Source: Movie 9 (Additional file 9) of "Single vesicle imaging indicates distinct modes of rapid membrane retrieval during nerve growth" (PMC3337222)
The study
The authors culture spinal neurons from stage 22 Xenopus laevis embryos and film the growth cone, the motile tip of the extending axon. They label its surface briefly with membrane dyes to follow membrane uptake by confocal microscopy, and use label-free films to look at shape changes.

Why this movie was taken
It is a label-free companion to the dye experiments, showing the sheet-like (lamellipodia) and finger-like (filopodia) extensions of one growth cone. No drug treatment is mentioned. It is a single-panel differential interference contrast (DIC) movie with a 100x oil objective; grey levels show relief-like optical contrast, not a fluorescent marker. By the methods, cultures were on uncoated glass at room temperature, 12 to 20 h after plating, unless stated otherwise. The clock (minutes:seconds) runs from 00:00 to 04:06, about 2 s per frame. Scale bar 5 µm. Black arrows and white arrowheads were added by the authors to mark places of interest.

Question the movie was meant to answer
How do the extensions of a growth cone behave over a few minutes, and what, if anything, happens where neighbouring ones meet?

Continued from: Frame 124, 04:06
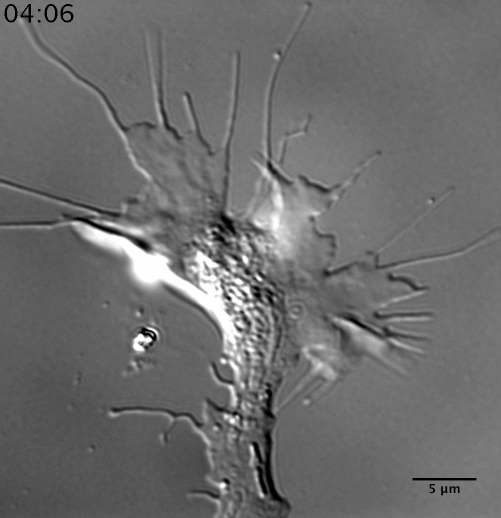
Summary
This frog spinal growth cone constantly remodels a thin veil and filopodia around a granular central domain. From other work, actin assembly extends the edges, while retrograde flow and myosin tension draw them back. Here advance and withdrawal ran side by side, so control is local. Filopodia also repeatedly left focus and returned, so many swing above the glass.

From 00:14 to 00:42, the two sides of a 5 µm bay met, overlapped by about 2.5 µm and became continuous-looking sheet. The opposite lobe closed a second bay by 02:20, and the cleft root closed a third by 03:34. None visibly reopened, although later withdrawal removed much of the sheet around the first two.

The second-bay lobe's rear veil lifted off the glass from about 03:04 and folded in by 03:44; the first-bay lobe's lifted from about 03:58, probably as adhesions failed under tension. By 04:06 the growth cone was less broadly spread, with long filopodia and thick rear folds.

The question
The movie answers this largely. Extensions lengthen, swing and withdraw within seconds, and neighbours meet with different outcomes. Some veil edges overlapped or met and the space between them vanished (00:14–00:42, 02:06–02:20, 03:18–03:34). Filopodia that met near their tips separated again (03:16–03:54), though they may only have crossed at different heights.

The first closure left a dot, seen from 00:32, and a row of tiny rings, seen by 00:42. Both travelled inward at roughly 6 µm/min and joined the central domain's granules by about 01:18–01:26. This is how small endocytic vesicles would behave, and in macrophages most macropinosomes form where ruffles collide with neighbouring membrane (PMC8355319). In the study's own dye film of lamellipodial contact, labelled spots also appear near the meeting edges. Here, a stable fold or surface particle could ride the same flow, the other closures left nothing traceable, and DIC cannot show fusion or uptake.

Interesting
1. Only the closure with a wide, clearly visible overlap left cargo that could be followed inward. Overlap area may set how much membrane is retrieved; low confidence, from three events. Film a membrane dye and a fluid dye with DIC, and relate overlap to labelled vesicles, with and without Arp2/3 inhibition.

2. Both rear lobes lifted and folded, the second about 55 s after the first began. The folding is clear; a shared contractile or adhesion-release signal is a guess. Image adhesions by TIRF or interference reflection together with myosin and calcium, and test whether blebbistatin prevents folding.

3. The axon's branched side process and the nearby hook kept nearly the same form from 00:00 to 04:06 while the growth cone was rebuilt. The stability is clear; its cause, perhaps stronger adhesion, slower actin turnover or microtubule entry, is unknown. Compare actin turnover by photobleaching, and image adhesions and microtubules in both regions.

